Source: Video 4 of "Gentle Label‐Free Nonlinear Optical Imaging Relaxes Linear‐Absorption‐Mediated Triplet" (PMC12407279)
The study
The authors image unlabelled cells and tissues with rapidly scanned femtosecond near-infrared pulses, and ask how this light harms samples and by what mechanism. They follow the samples' own autofluorescence during repeated scanning, mostly in chicken breast tissue.

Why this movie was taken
To see whether what they follow in tissue can also be examined in live cells. Fresh mouse red blood cells, with no label and no specific preparation, were scanned repeatedly on the eSLAM microscope (1110 nm, 60 fs pulses, 5 MHz, 15 mW on sample). The same laser both exposes the cells and produces the image. Left panel: two-photon-excited autofluorescence (2PAF, yellow, detected at 593-643 nm). Middle: three-photon-excited autofluorescence (3PAF, blue/cyan, 417-477 nm). Right: composite of the two. The printed clock runs from 0.00 to 40.70 s. Scale bar 25 µm.

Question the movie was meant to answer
Does the autofluorescence of the red blood cells change during repeated scanning, and if so, in which channels and where in the field of view?

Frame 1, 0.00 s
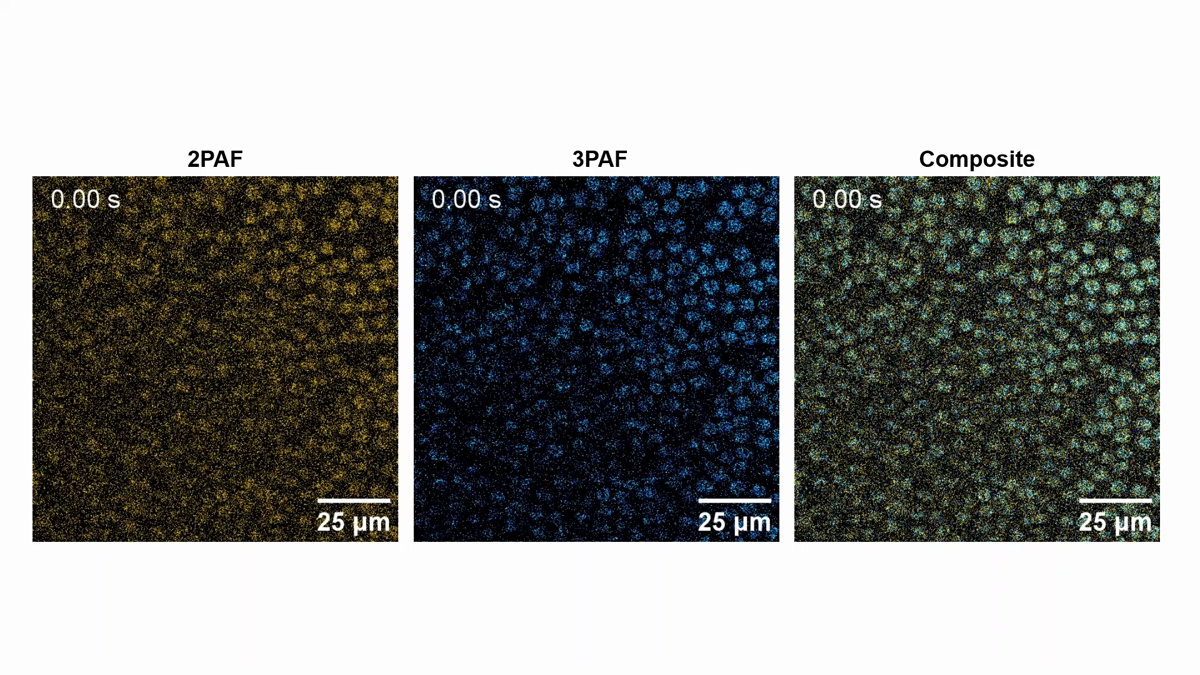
Mature mouse red blood cells fill the field: small, flexible discs packed with haemoglobin, without nucleus or mitochondria. They make ATP by glycolysis. NADH from glycolysis helps return oxidised haem iron to its oxygen-binding form, while NADPH from the pentose phosphate pathway keeps glutathione reduced against peroxides. Haemoglobin absorbs strongly and its haem quenches fluorescence, so intact red cells are normally only weakly autofluorescent.

At this wavelength, the 3PAF band would suit NAD(P)H, probably the main contributor here, although haemoglobin could also contribute. The 2PAF band is usually assigned to flavins; red cells hold little of these, so traces of porphyrin or oxidised haem products are also possible. Neither signal identifies a molecule on its own. The experiment asks whether repeated pulses alter this chemistry, for instance by driving haem oxidation or breakdown.

At the start, the cells look like separate, roughly round bodies about 5–6 µm across, with no obvious bursting or clumping. Their 3PAF stands out from the dark medium, whereas 2PAF is faint and barely above the background in much of the field. Cells toward the upper right are brighter in both channels; this probably reflects focus or illumination rather than different physiology, and it matters when judging where later changes occur.

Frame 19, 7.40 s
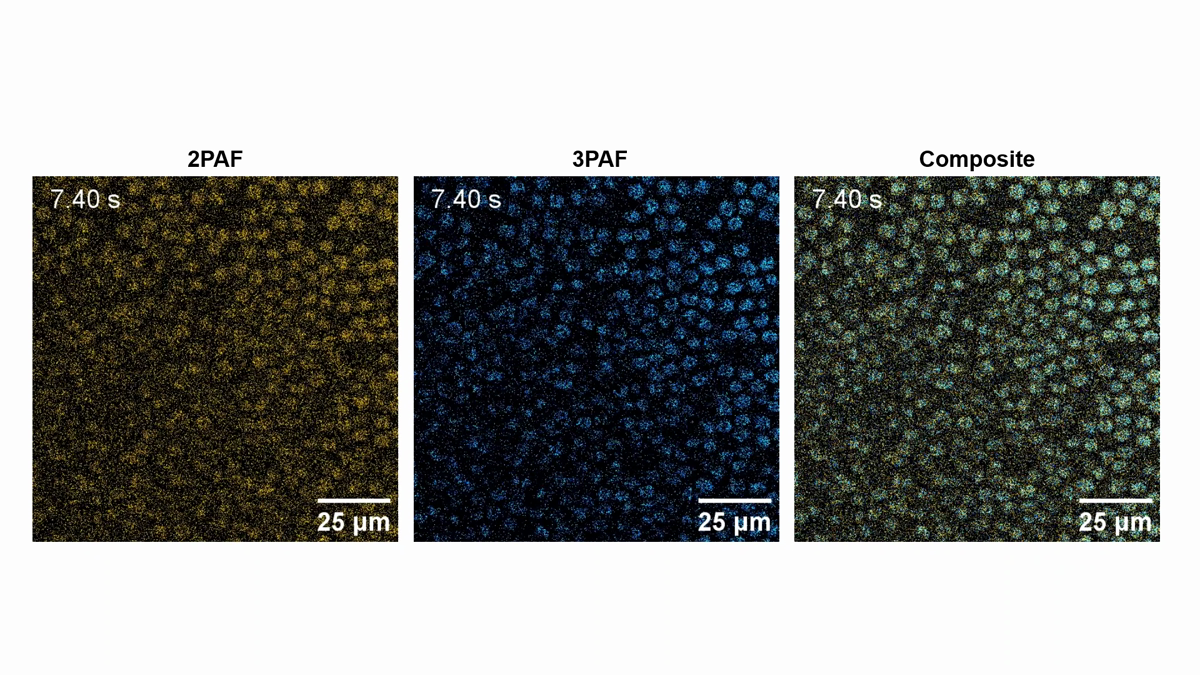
The red cells have not clearly changed their autofluorescence over these first 7.4 s of scanning. 3PAF still fills the cells at about its starting level, 2PAF remains weak, and the cells toward the upper right are still the brightest in both channels. Some cells at the upper left stand out slightly better in 2PAF, but this is close to the photon noise and could come from cells settling into focus.

The cells remain separate and round, with no visible lysis, and small changes in their spacing suggest they are loosely settled rather than firmly attached. A sudden loss or rise of fluorophore is therefore unlikely so far. Haem oxidation could still be under way without a fluorescent product, with reductases and glutathione probably limiting its effects. If photoproducts are forming, they have not built up enough to be seen, which would fit a response that needs accumulated dose; these frames cannot tell that apart from no damage.

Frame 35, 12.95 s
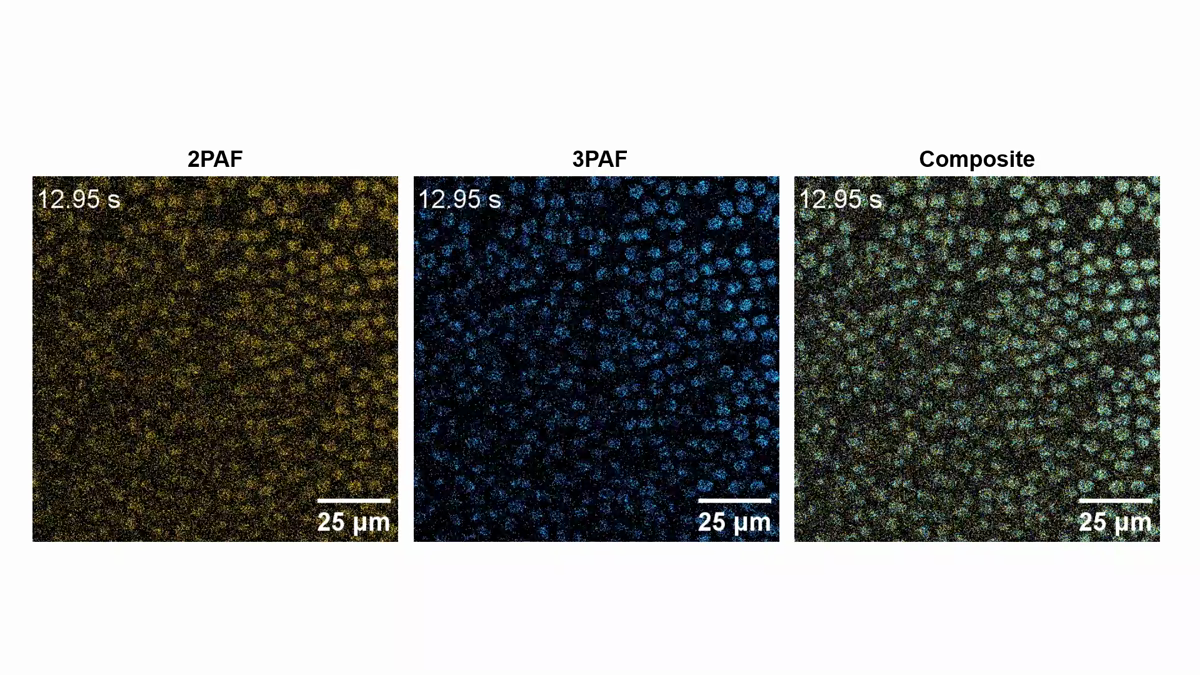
The red cells still hold their autofluorescence roughly steady after nearly 13 s of repeated scanning. 3PAF remains confined to the cell bodies, with the same gradient toward the upper right, so the NAD(P)H-like pool shows no obvious bleaching or oxidation, although a small loss would be hidden by photon noise. In 2PAF, cells along the right side are perhaps slightly easier to pick out, but the difference is too small to call a fluorescent product. The upper-left cells that seemed clearer in 2PAF at 7.40 s have not kept brightening, which supports focus or noise over accumulating photochemistry there.

The cells shift slightly against one another but keep their outlines, with no visible ghosts or bursting, so their membranes are probably still retaining haemoglobin. Any haem damage so far is either slight, repaired or non-fluorescent; a product that needs more accumulated dose remains possible.

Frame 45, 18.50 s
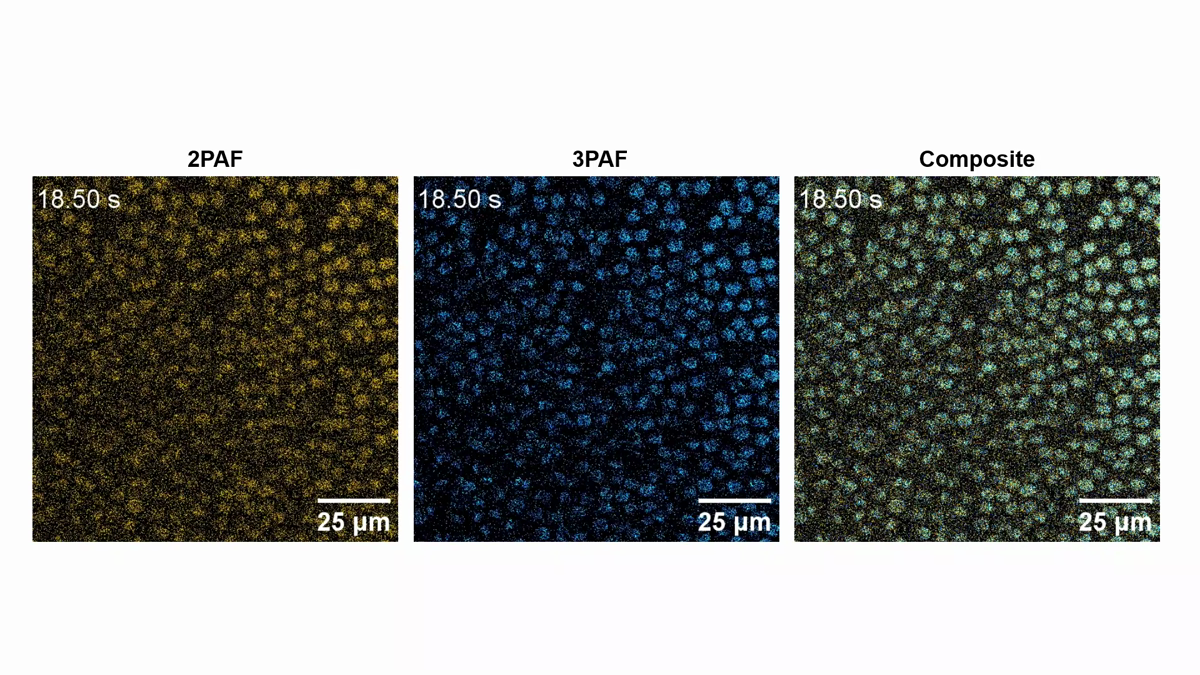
The red cells are now gaining autofluorescence in both channels, modestly and across the whole field. By 18.50 s the displayed 2PAF is about 7% above the opening scans in each quadrant and 3PAF about 10–15% above, beyond the scatter between early scans. The gain is easiest to see on the right and along the top, where 2PAF discs now stand out, but the fainter cells toward the lower left rise by a similar fraction or, in 3PAF, slightly more.

A rise argues against net bleaching as the main visible effect. More probably, pulses absorbed by haemoglobin are converting haem into fluorescent products, which could reach both bands; in other work, weakly fluorescent haemoglobin in red cells turns into stable fluorescent photoproducts when illuminated [PMC11594999]. Extra NADH could raise 3PAF, but would not by itself explain 2PAF. Slow settling of cells into focus could lift both channels and is not excluded. The cells still shift slightly and remain round, without visible lysis, so any chemistry is proceeding inside apparently intact cells.

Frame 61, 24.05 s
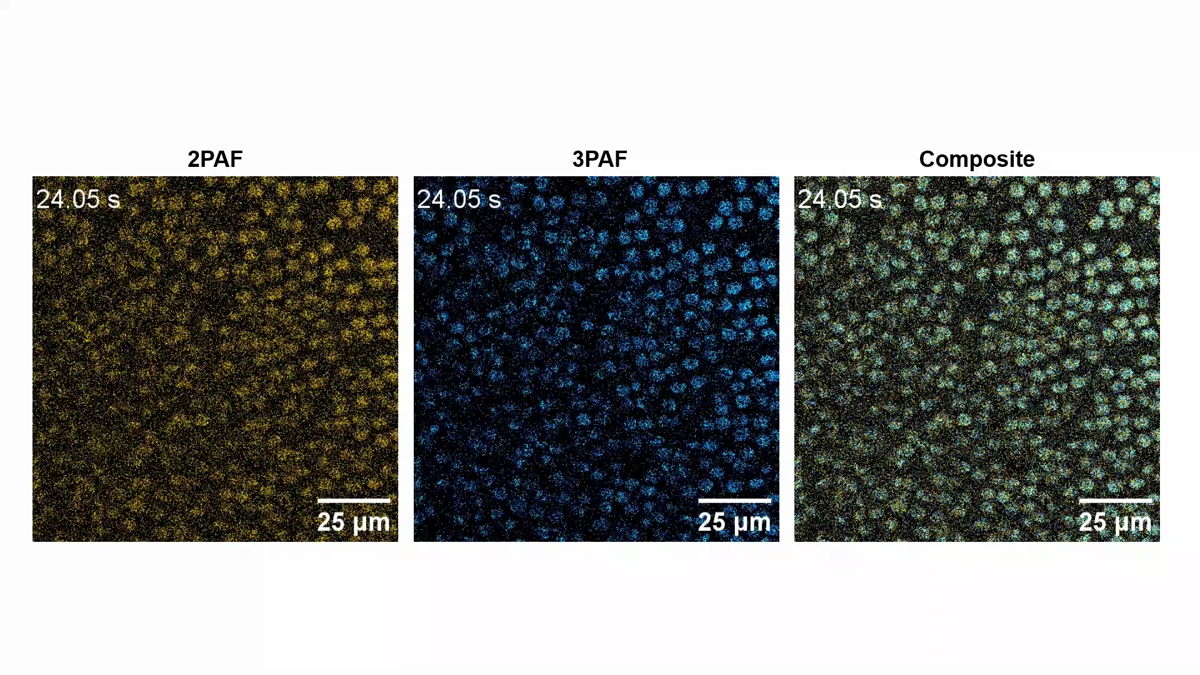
The red cells continue to gain autofluorescence slowly in both channels, and the gain is shared across the field. By 24.05 s displayed 2PAF is about 8–12% above the opening scans in every quadrant; 3PAF has edged up again, by only a few per cent since 18.50 s, and also stays above its starting level everywhere. Cells toward the lower left remain the dimmest because they began dim, not because they fail to respond: their 3PAF has risen by about a fifth.

The balance is not shifting toward 2PAF, so there is no sign of NAD(P)H giving way to oxidised flavin, which is scarce in red cells anyway. A product with broad emission, probably altered haem or haemoglobin, would explain a rise in both bands. Its identity is not shown.

The cell outlines are no sharper than at the start, which weakens the idea that the field is simply coming into better focus, although settling of cells into the focal plane could still contribute. The cells jostle slightly but stay round and separate, with their signal inside their outlines and no visible lysis or leakage.

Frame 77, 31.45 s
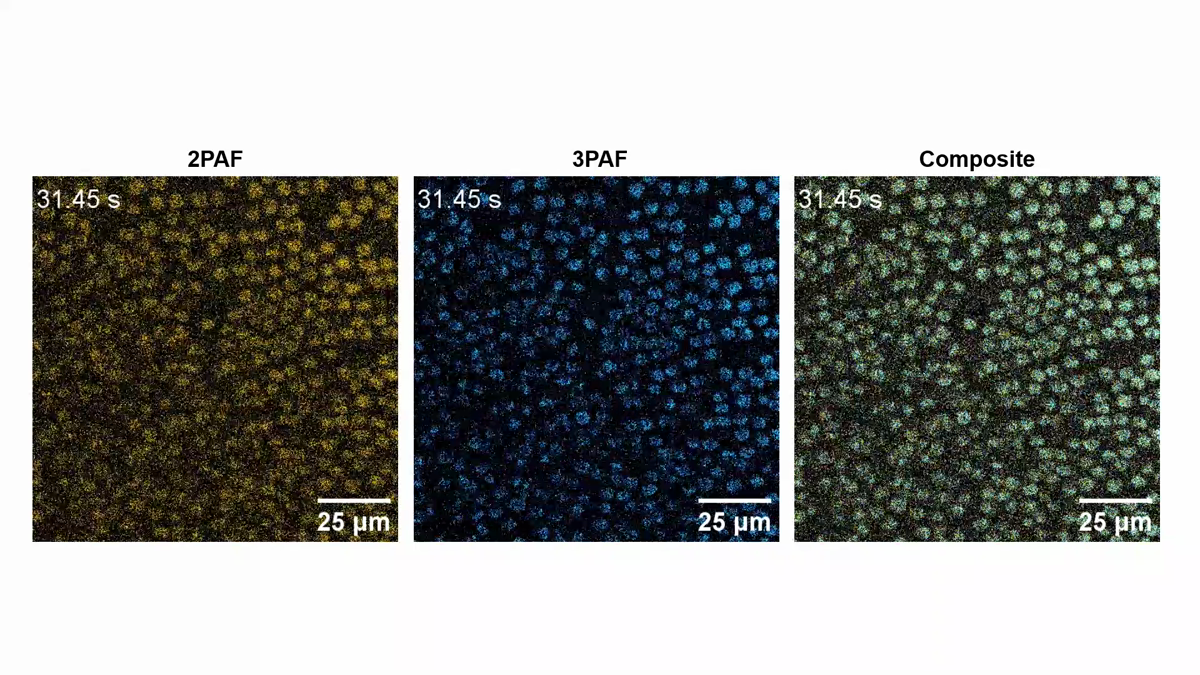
The red cells keep brightening slowly in both channels throughout the field. Between 24.05 and 31.45 s displayed 2PAF rises by roughly another 5% and 3PAF by about 4%, and cells toward the lower left take part as much as those on the right and along the top. 3PAF is not merely fluctuating: it has now built up to well above its starting level, so there is no visible net loss of the NAD(P)H-like signal, although a new fluorescent product could mask one.

Neighbouring cells brighten to similar degrees and no single cell flares; the spread of brightness between cells is about what it was at the start. That suggests a graded photochemical change shared by cells with similar haemoglobin content, not abrupt death of individual ones. The gain fills the discs without bright spots, as expected if the source is altered haemoglobin, which fills the cytoplasm, though photon noise limits this reading.

Settling into focus could still add to both channels. The cells jostle but remain round and separate, with no visible lysis.

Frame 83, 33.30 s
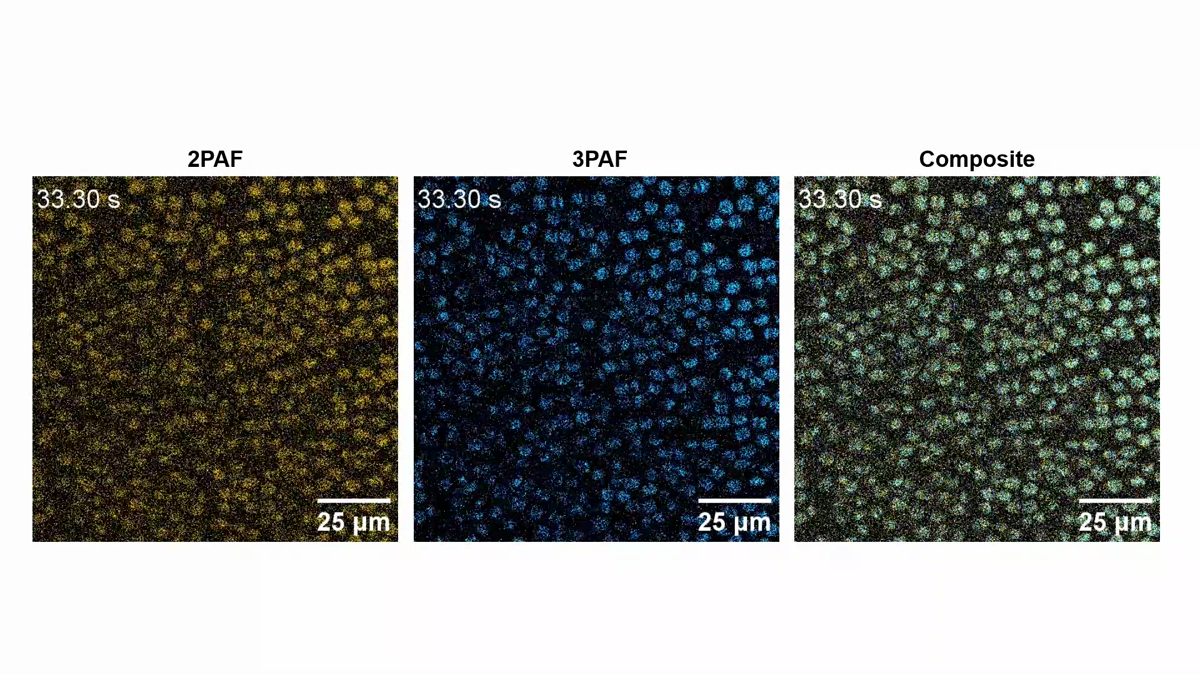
The red cells show at most a small further gain over this 1.85 s step, which adds only one new scan. Both channels are about 2–3% higher than at 31.45 s, close to the usual scatter between scans, and the raised level now extends across the field, including the dim cells toward the lower left. A fluorescent product that accumulates slowly with dose would add little in so short a time, so this step does not separate photochemistry from slow settling into focus.

One compact cell near the left edge, a little above halfway down, stands out. It was already bright in 3PAF in the preceding scans; now its 2PAF also jumps above that of its dimmer neighbours. It could be a cell turned on edge, which packs more haemoglobin into the focal volume, or the start of a local photochemical reaction, or partly photon noise. Growth or spread in later scans would favour a local reaction.

Elsewhere the cells shift slightly but remain round and separate, with 3PAF confined to their bodies, so there is no visible lysis.

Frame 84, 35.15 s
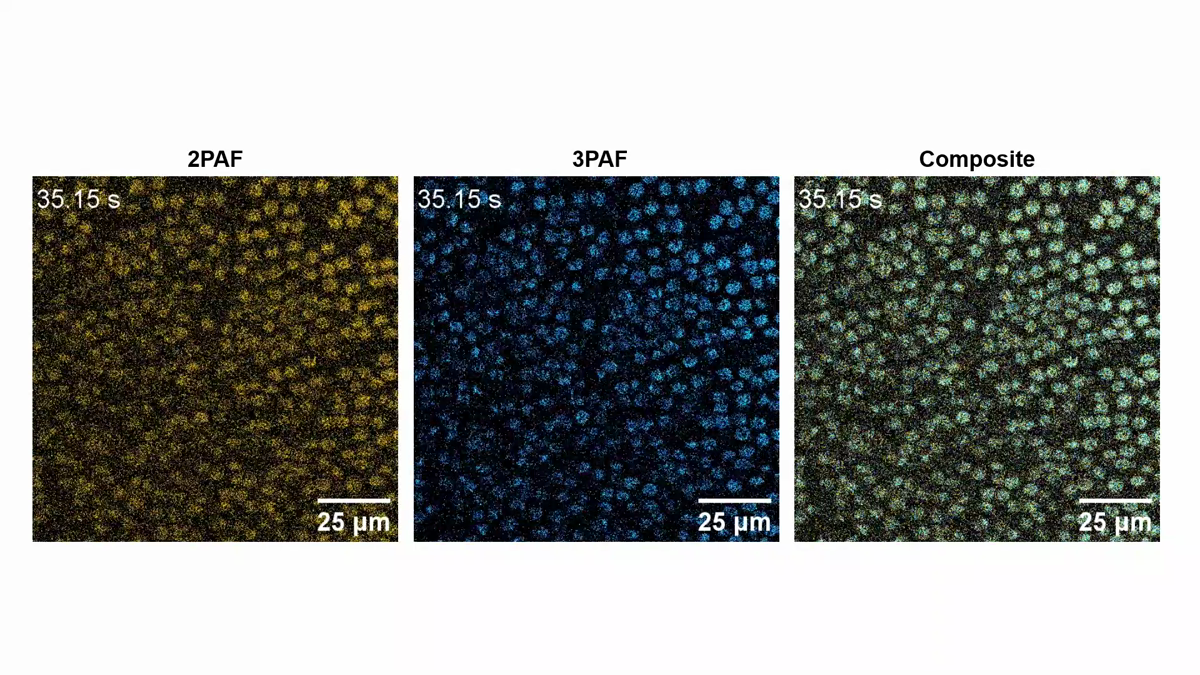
The red cells show no clear further gain over this one scan; both channels hold their raised level across the field, including toward the lower left. The compact cell near the left edge is still there and still bright in 3PAF, but it has dimmed in both channels since 33.30 s and has not spread. A cell tilting as it jostles, with some photon noise, therefore fits better than a growing local reaction.

In the upper left, a few neighbouring cells are poorly separated and form a grainy patch about two cells wide. Its 2PAF is about a tenth stronger than in the previous scan, while its 3PAF is unchanged and its outlines there were already partly merged at 33.30 s. It could mean that a damaged cell is leaking haemoglobin, or that altered haem products are forming locally, but cells overlapping or tilting would look similar, and one scan cannot separate these. Spread or brightening would favour damage; a return of discrete discs would favour movement. Elsewhere the cells remain round and separate, without visible lysis.

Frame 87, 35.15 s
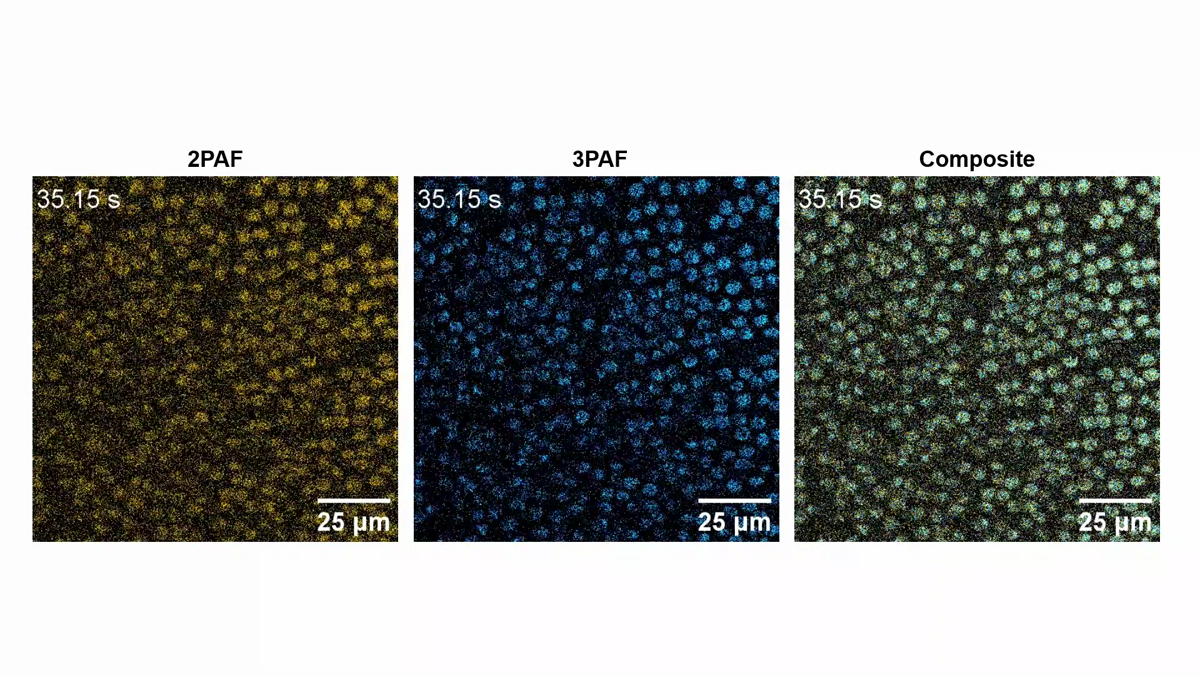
The red cells show no change here, because the clock still reads 35.15 s and this is the same scan shown again. No further exposure is recorded, so the unchanged 2PAF and 3PAF cannot be read as the photochemistry levelling off or as the cells resisting damage.

For the same reason, the grainy patch of poorly separated cells in the upper left has not yet passed the test of persistence. Haemoglobin leaking from a damaged cell, a local build-up of altered haem, and simple tilting or overlap of cells all remain possible, and only a later scan can separate them. Across the rest of the field, the stronger signal still lies within round, separate cells on the right and along the top, so this scan gives no clear evidence of lysis there.

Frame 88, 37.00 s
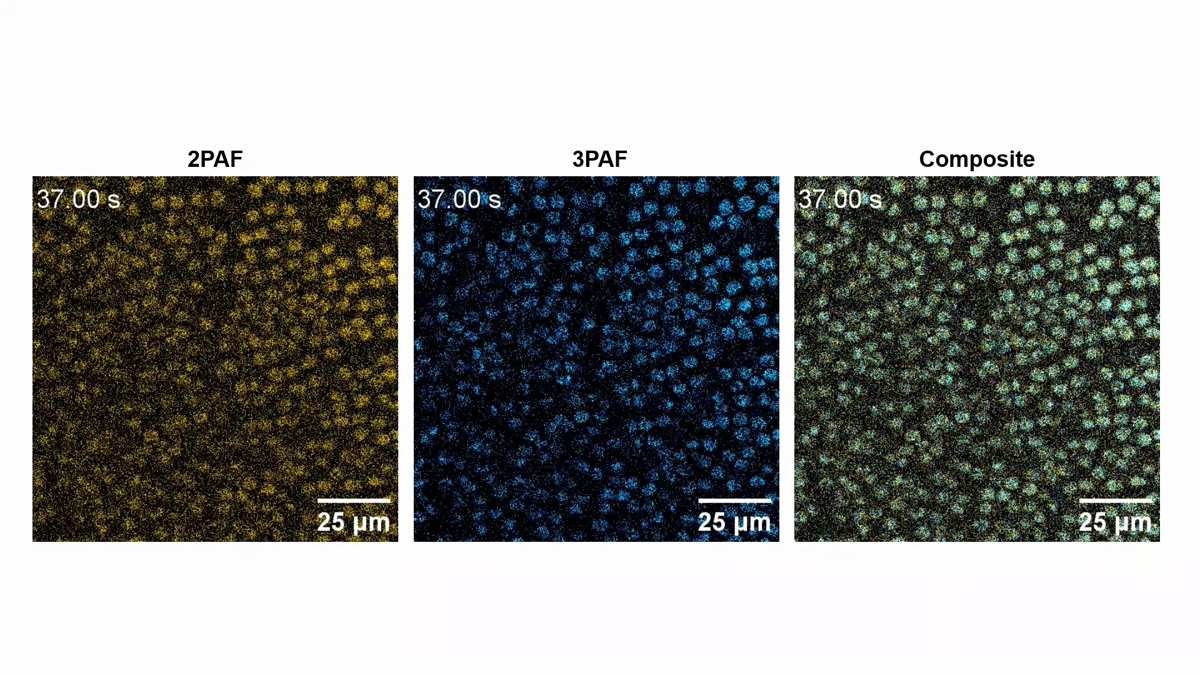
The red cells in the upper left are again mostly separate discs in 3PAF, although 2PAF there is still a blurred patch. The patch at 35.15 s has neither spread nor brightened clearly, so it was probably cells tilting or overlapping as they jostled, not haemoglobin leaking from a damaged cell.

Both channels are about 1–2% lower than in the previous scan, a step no larger than the usual flicker. The raised autofluorescence is therefore held across the field, toward the lower left as well as on the right and along the top, without a further gain in this scan.

A couple of cells near the top look like rings in 3PAF, with a dim centre. Similar rings appear here and there in earlier scans, so this is not a new event. It would fit biconcave discs lying flat, whose thin middle holds less haemoglobin and NAD(P)H, though photon noise gives the same look in a single scan. Emptied ghosts are less likely because the rims remain bright. Any slow photochemistry still appears to be proceeding without visible lysis.

